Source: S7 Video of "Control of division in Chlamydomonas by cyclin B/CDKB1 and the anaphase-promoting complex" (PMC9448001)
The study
The authors use long-term time-lapse microscopy of single cells of the green alga Chlamydomonas reinhardtii, wild type and temperature-sensitive mutants, to study how cyclin B, its kinase partner and the anaphase-promoting complex (APC) relate to division and microtubule structures.

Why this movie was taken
It is one of a set following microtubule-related events in different mutants. The cell carries cdc27-6, a temperature-sensitive mutation in a core APC subunit, and is filmed at restrictive temperature (about 33 °C) on agarose. It expresses EB1 tagged with mNeonGreen; EB1 binds the plus ends of growing microtubules. Left: brightfield. Right: EB1-mNeonGreen in yellow, chloroplast autofluorescence in blue. The area above is blank; axis numbers are image pixels. Single focal plane, one frame every 3 min, 55 frames; the small, blurred printed clock appears to run from about 9:00 to 11:42 (h:min) after the start of the time-lapse. Scale not stated.

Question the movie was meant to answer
When the APC is inactivated, where is EB1 signal over time, and does its pattern or the cell's shape change?

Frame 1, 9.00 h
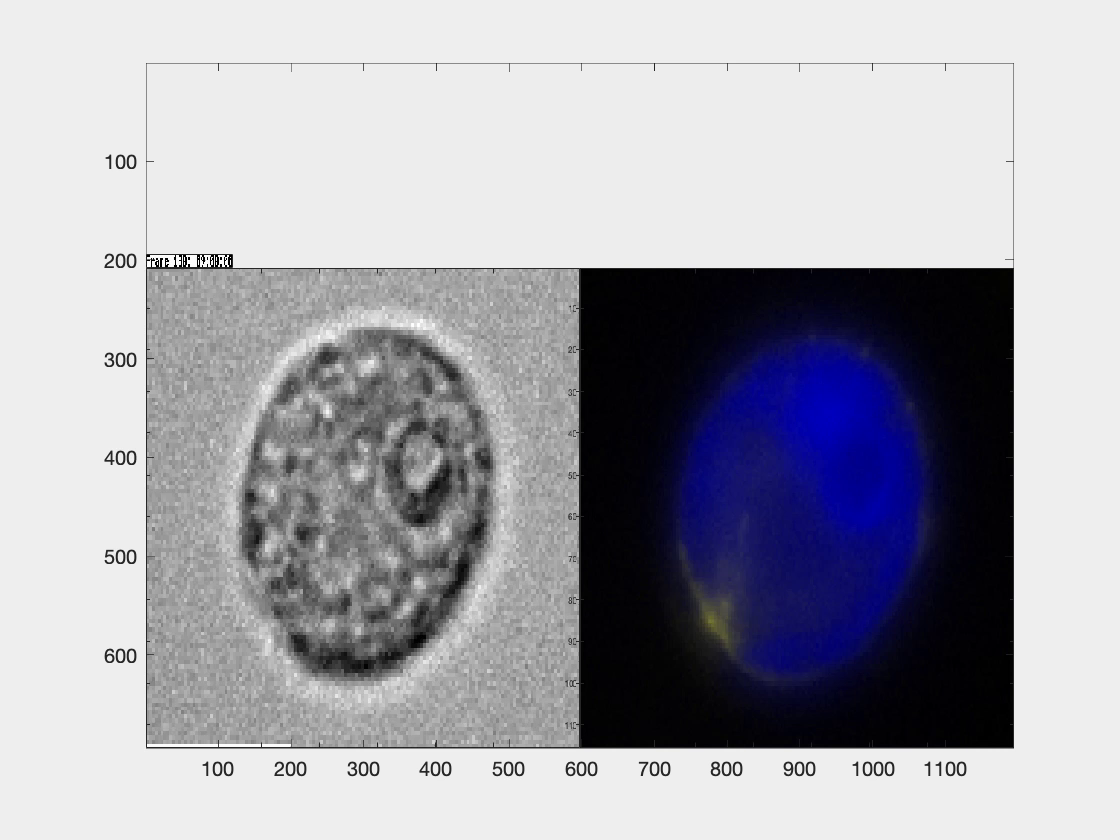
This is a single Chlamydomonas cell, whose cup-shaped chloroplast wraps around the nucleus and central cytoplasm. The pyrenoid, a carbon-fixing compartment, sits in the thick base of the cup, and the basal bodies lie at the opposite, anterior end and organise the interphase microtubules. From other work, cells grow through a long G1 before dividing, often several times in succession; on mitotic entry, microtubules reorganise into a spindle and then into arrays along the cleavage furrow. The APC normally tags cyclin B and securin for destruction, allowing sister chromatids to separate and the cell to leave mitosis. With the APC subunit Cdc27 disabled, a cell should be able to enter mitosis but not complete it; EB1 tests what its growing microtubules do then.

At 9 h the cell still looks interphase-like: it is a smooth oval with no furrow, and EB1 is concentrated at one end, with faint extensions along the cortex and into the cytoplasm. The ringed body near the far side is probably the pyrenoid, surrounded by strong chlorophyll signal, so the EB1 focus probably marks the basal-body pole, from which microtubules radiate. No spindle-like EB1 structure is visible, although one focal plane could miss it, and nuclear state is not labelled.

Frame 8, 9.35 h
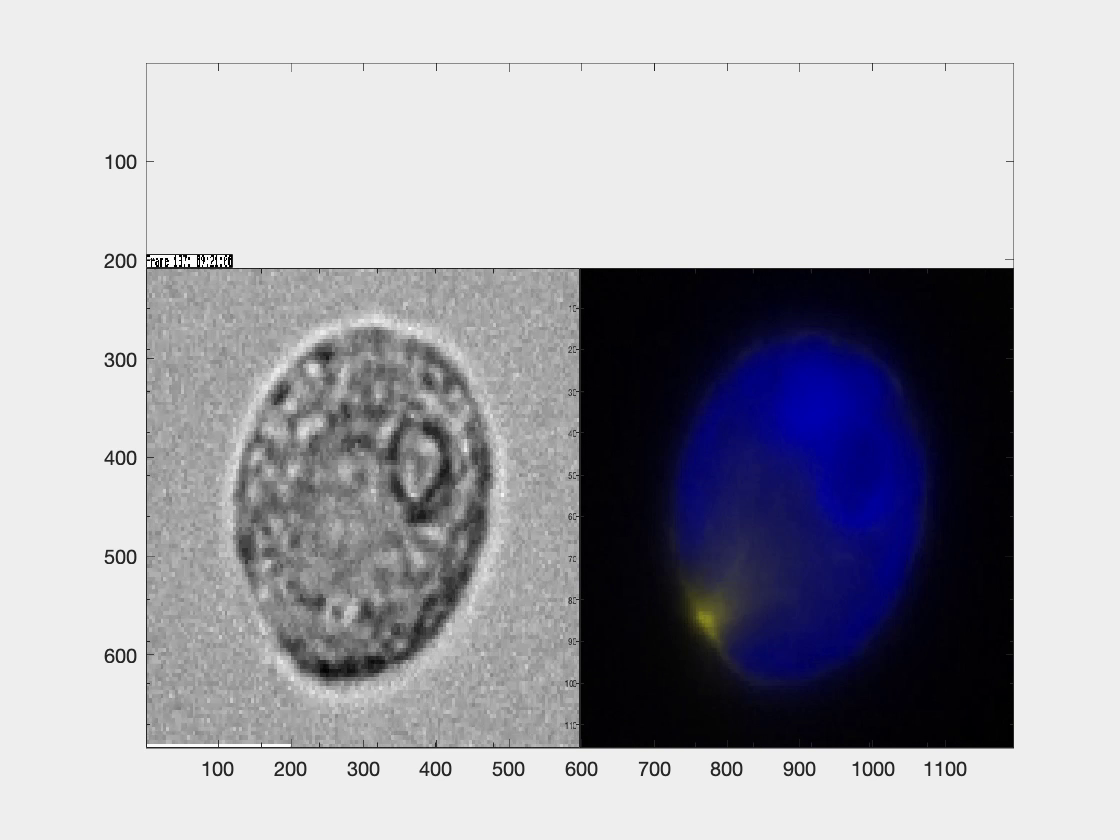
The cell keeps one anterior microtubule-organising site but is gathering its EB1 there more tightly. At 9.00 h the signal was an elongated patch with streaks along the cortex and into the cytoplasm. From about 9.20 h it condenses, and by 9.35 h it is a brighter, compact focus on the same stretch of cortex, with a soft fan of EB1 spreading inward. More growing plus ends therefore probably lie close to the basal bodies, with fewer long microtubules reaching along the cortex. This could be an early step in preparing for mitosis, but an interphase array shifting through a single focal plane could look similar.

The central cytoplasm also looks smoother from about 9.20 h, perhaps because the nucleus is better in view or granules have moved aside; the pyrenoid's changing outline suggests focus contributes. The cell remains an unfurrowed oval without a visible spindle, so nothing yet shows mitotic entry or an APC-dependent arrest.

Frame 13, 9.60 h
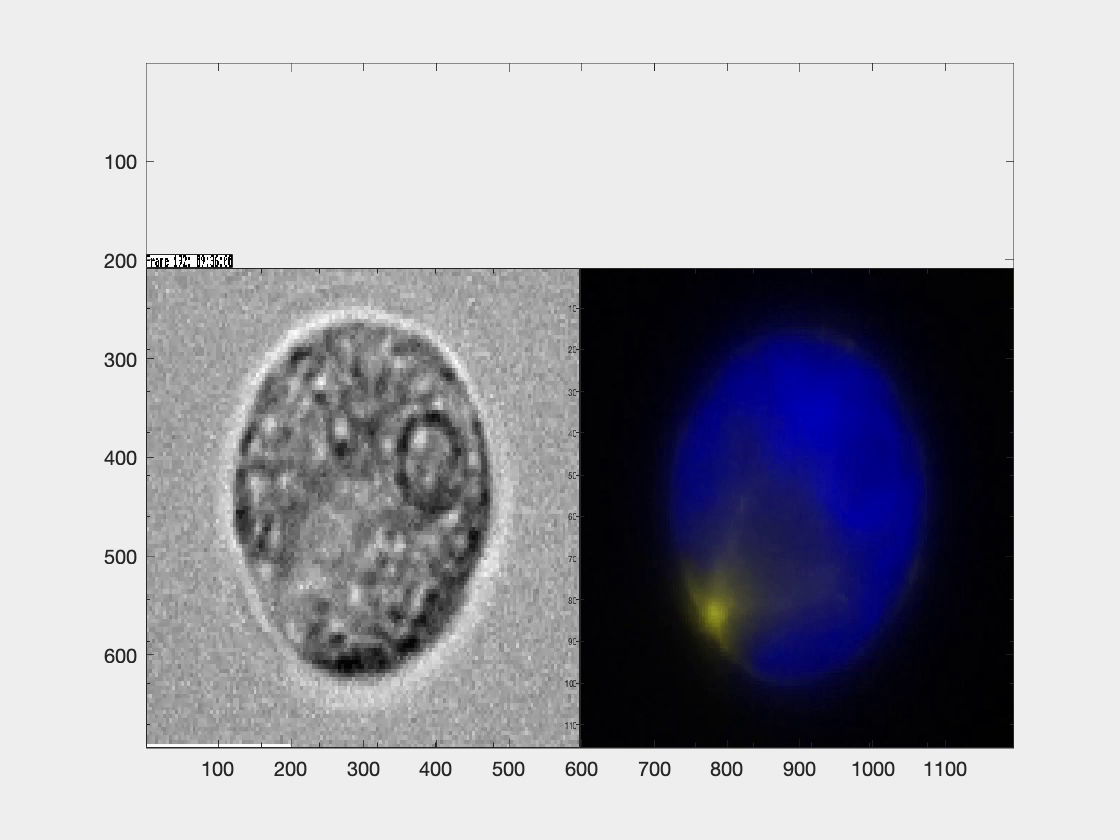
The cell holds its single anterior microtubule-organising site through this quarter hour. The tighter focus noted earlier has therefore lasted, which makes a chance passage through the focal plane less likely. EB1 stays concentrated at the same stretch of cortex, and by 9.60 h the focus is slightly rounder and broader. Its inward fan now fills a clearer, dome-shaped, chlorophyll-poor region, with faint streaks along the edges. Growing microtubules are probably still running from the basal bodies around the nucleus and along the inner face of the chloroplast cup, although much of the haze could be unbound EB1.

The cytoplasm behind the focus also looks clearer, and from about 9.50 h its boundary with the granular chloroplast side is easier to see. The nucleus may be settling close to the basal bodies, as other work describes before division, but a focus change is possible. With no bipolar spindle or furrow, an APC block is still untested here.

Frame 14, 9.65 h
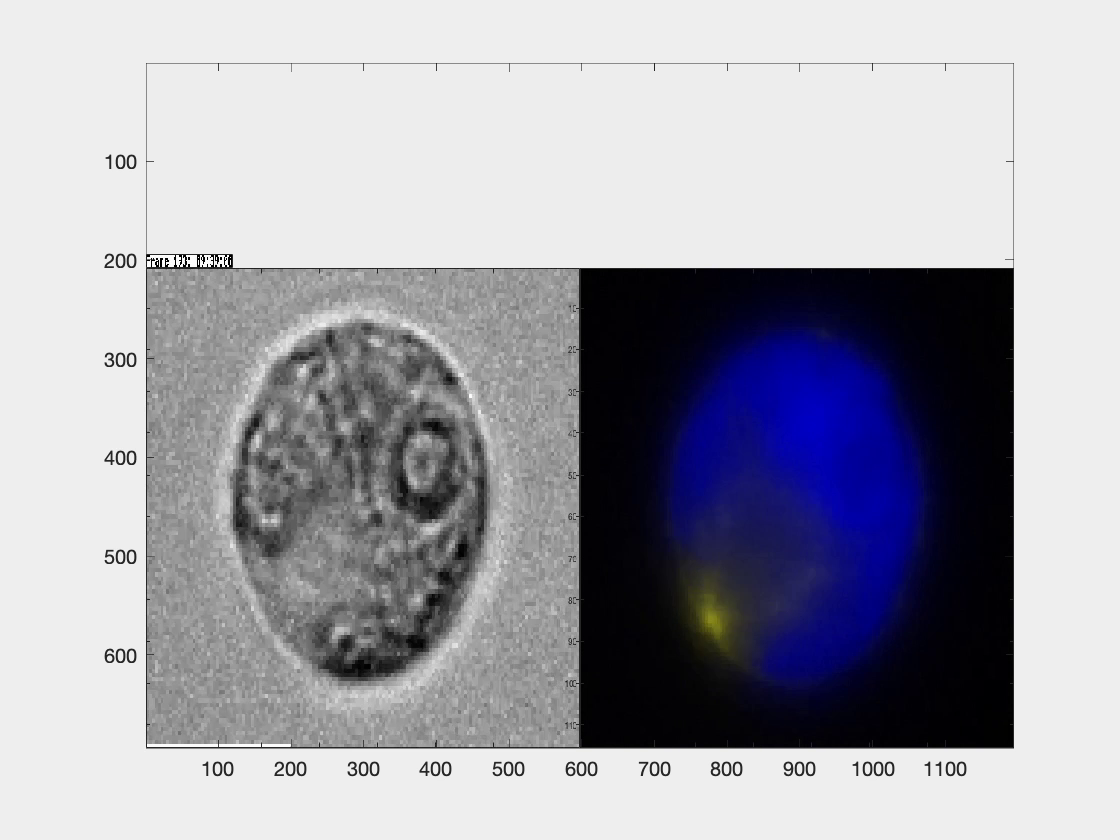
The cell stays in its pre-spindle arrangement, with one microtubule-organising site at the anterior cortex and no sign of division. Over these 3 min the EB1 focus keeps its place but looks slightly less compact, drawn out along the cortex, and the streaks that edged its inward fan are harder to see. That is within what plus-end turnover or a small focus shift could produce, so I would not read it as the array coming apart.

The chlorophyll-poor region behind the focus now looks rounder and is evenly filled with faint EB1, and the cytoplasm there is smooth and sharply bounded by a chloroplast lobe. Its shape and position fit a nucleus lying just behind the basal bodies, though without a nuclear marker this remains a guess. The pyrenoid's rim and the granules changed together, so much of the added clarity probably comes from refocusing rather than organelle movement.

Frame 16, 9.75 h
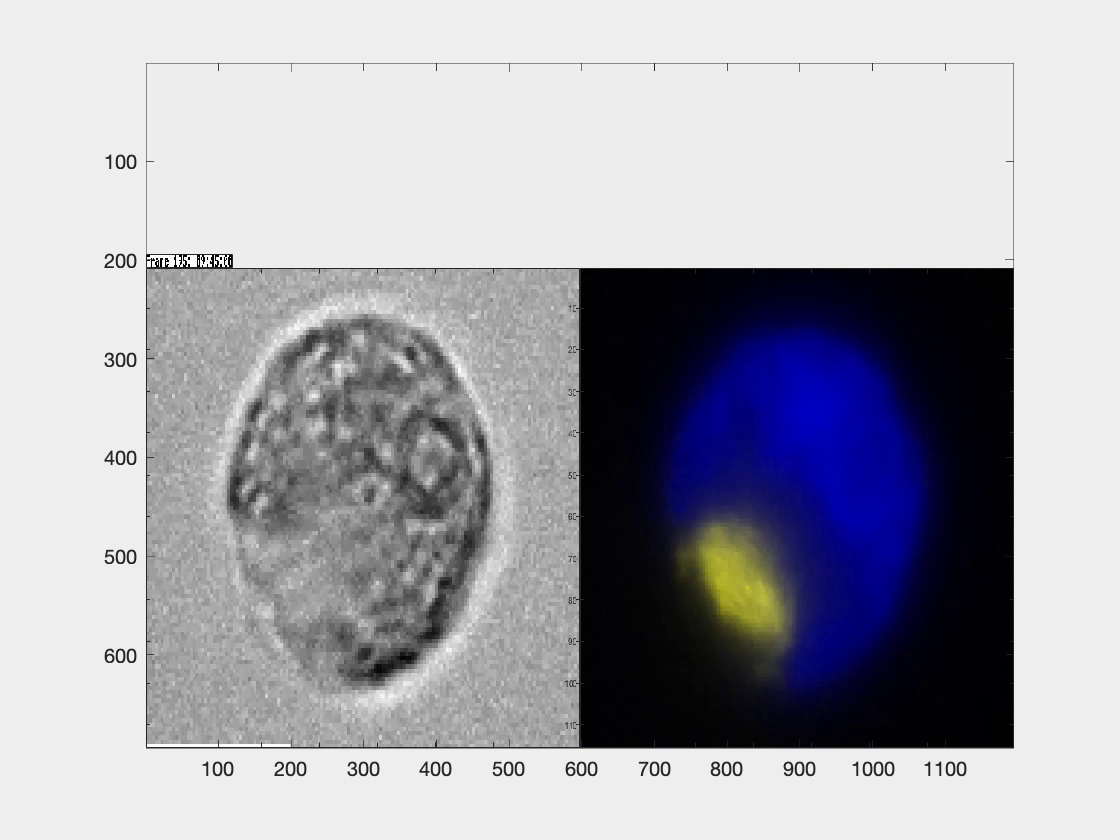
The cell has entered mitosis: within 6 min it splits its single anterior EB1 focus in two and builds a spindle-like array. At 9.70 h two bright EB1 foci sit apart on the anterior cortex, joined by a thin curved EB1 line and flanking the rounded, EB1-poor region I took for the nucleus. These are probably the separated basal-body pairs, with microtubules growing between and around them. By 9.75 h a broad, intense EB1 body occupies much of that region, its long axis roughly parallel to the line between the former foci, with faint tufts beyond its ends.

Growing microtubules have therefore probably entered the nuclear space, consistent with the partly open mitosis described in Chlamydomonas. The speed suggests a switch-like rise in mitotic kinase activity, though kinase is not measured here. The anterior margin also flattens and becomes uneven, without a clear furrow. Entry despite the cdc27-6 lesion is expected; whether this spindle can disassemble is the test of APC function.

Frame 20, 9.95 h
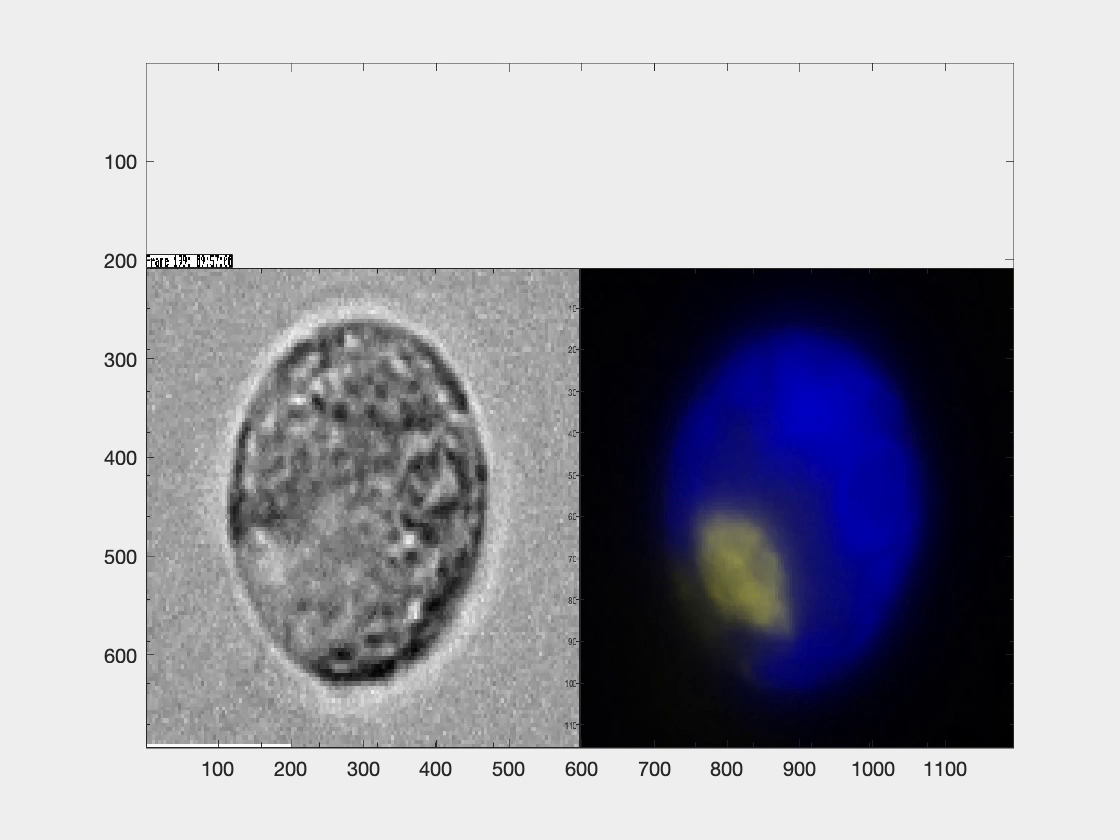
The cell holds its spindle-like array for the full 12 min without dividing it or taking it apart, the first behaviour here that fits a block in mitotic exit. In a wild-type cell of the same study filmed at this interval, the equivalent EB1 body fills a single frame and a furrow is open 3 min later. Here the body stays a single compact structure just behind the anterior cortex and loses the tufts beyond its ends. By 9.95 h it is somewhat broader and more sharply bounded, with a tapered end. Growing plus ends are probably now mostly confined to the spindle; without APC activity, cohesin should stay intact and cyclin B high, so chromatids cannot part.

EB1 dims, unevenly, from its 9.75 h peak, perhaps because fewer plus ends are growing after the assembly burst, though focus or bleaching could contribute. No elongation, splitting or furrow-associated EB1 appears. The flank beside the pyrenoid dents slightly at 9.80 h and then smooths; in the wild-type cell that flank also indents during division, so this may be a cleavage step that is not sustained. The anterior margin, uneven at 9.75 h, is smooth again. This duration alone does not yet prove arrest.

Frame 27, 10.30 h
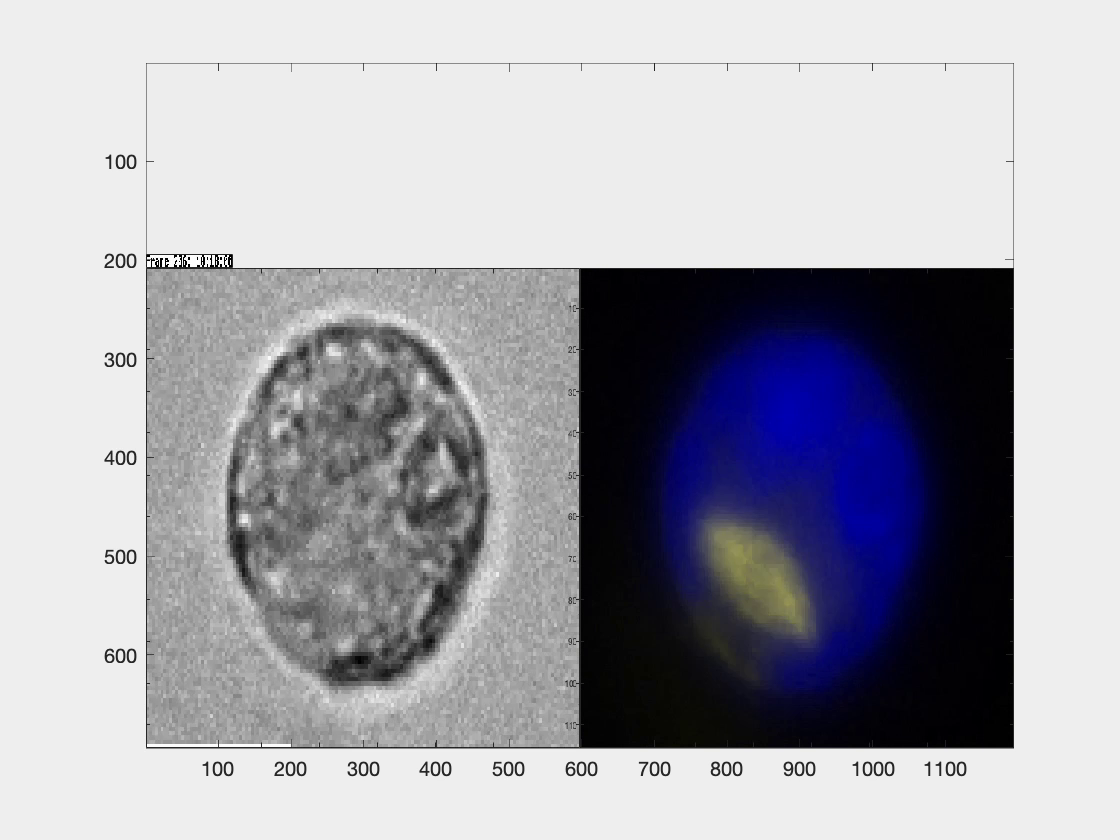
The cell is now holding its spindle well beyond the normally brief stage. About 33 min after it appeared, EB1 still marks one undivided body, strengthening the case for a metaphase-like arrest. By 10.30 h the body is narrower and slightly longer, tapering at both ends, and sits a little deeper from the anterior cortex. Its microtubules are probably being focused into two poles, although a tilting spindle could look similar. The modest lengthening, without a central gap or separating halves, is not evidence of anaphase.

EB1 dims near 10.05 h as the pyrenoid sharpens, then recovers, so that dip is probably focus rather than spindle loss. Sustained EB1 suggests that plus ends keep growing, in a spindle that is maintained rather than frozen. A faint EB1 strip along the anterior cortex suggests a few microtubules outside the spindle, but no furrow accompanies it. Persistent cyclin B and uncleaved cohesin would explain the hold, though neither is measured here.

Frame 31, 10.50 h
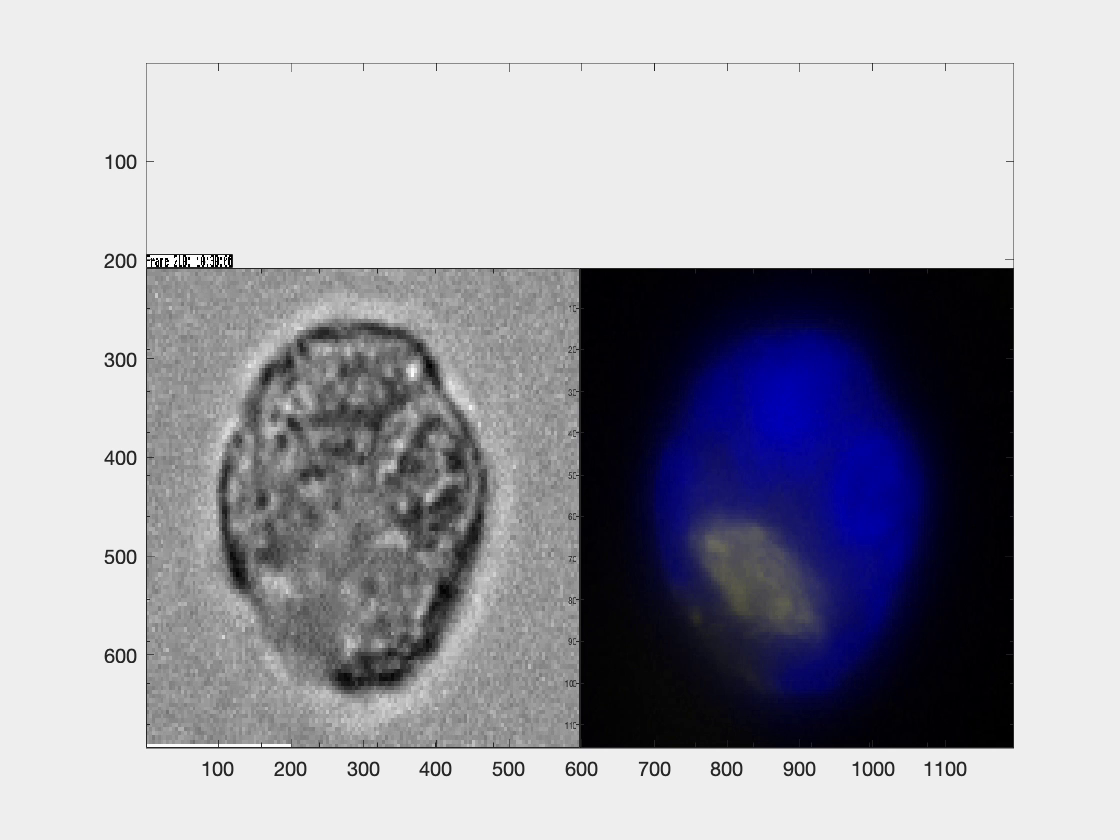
The cell keeps its single spindle, now about 45 min old, but the structure is loosening and the cell surface is starting to deform. By 10.40 h the tapered EB1 body has widened, with streaks inside it. By 10.50 h it is blunt-ended, angular and much dimmer, still without two separating halves. Its poles are probably less tightly focused and fewer plus ends may be growing, although spindle tilt, focus or bleaching could contribute. This is not mitotic exit: no interphase-like focus returns, and only a faint EB1 spot lies between the spindle and the nearby cortex.

The flank beside the presumed pyrenoid indents at 10.40 h, nearly smooths out, then indents again by 10.50 h, as the opposite flank becomes angular. The dent is only a few per cent of the cell's width and no EB1 array reaches it. It lies roughly opposite the anterior EB1 site, however, where a dividing wild-type cell of the same study develops its second, pyrenoid-side cleft. It may therefore be an unsustained attempt at cleavage rather than a random change in cortical tension or wall attachment. Either way, the spindle arrest does not hold cell shape fixed.

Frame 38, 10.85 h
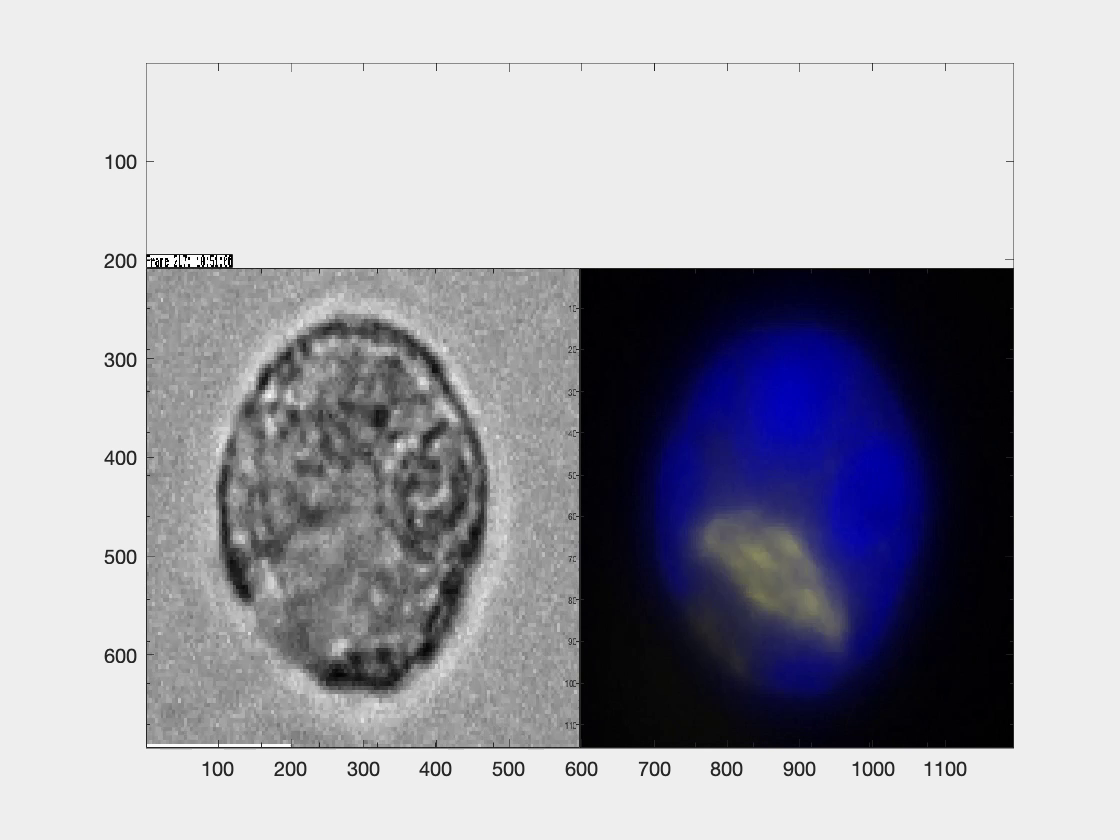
The cell is still arrested with one undivided spindle, now about 66 min old, and the loosening I described at 10.50 h did not progress. The EB1 body slims by 10.70 h, then brightens and broadens again. By 10.85 h it has distinct internal streaks, one tapered end and one blunter end. Recovery of EB1 argues against steady spindle collapse or bleaching alone. Its long axis has also turned by almost 20 degrees since 9.75 h while the cell outline has not, so the spindle is probably not firmly anchored. Plus ends are probably still growing along bundles that keep rearranging, although tilt through the focal plane could cause some of the change. With no central gap or separating halves, anaphase remains absent, as expected if chromatid cohesion persists without APC activity.

Some microtubules now seem to grow outside the spindle: an EB1 streak runs along the chloroplast margin near the pyrenoid at 10.55 h, another reaches from the spindle side toward that flank at 10.70-10.80 h, and faint EB1 lies near the anterior cortex. The flank dent fades by 10.60 h, so no furrow followed it. A small, round clear body near the anterior cortex at 10.80 h may be a contractile vacuole, too fast-cycling to follow at 3 min intervals.

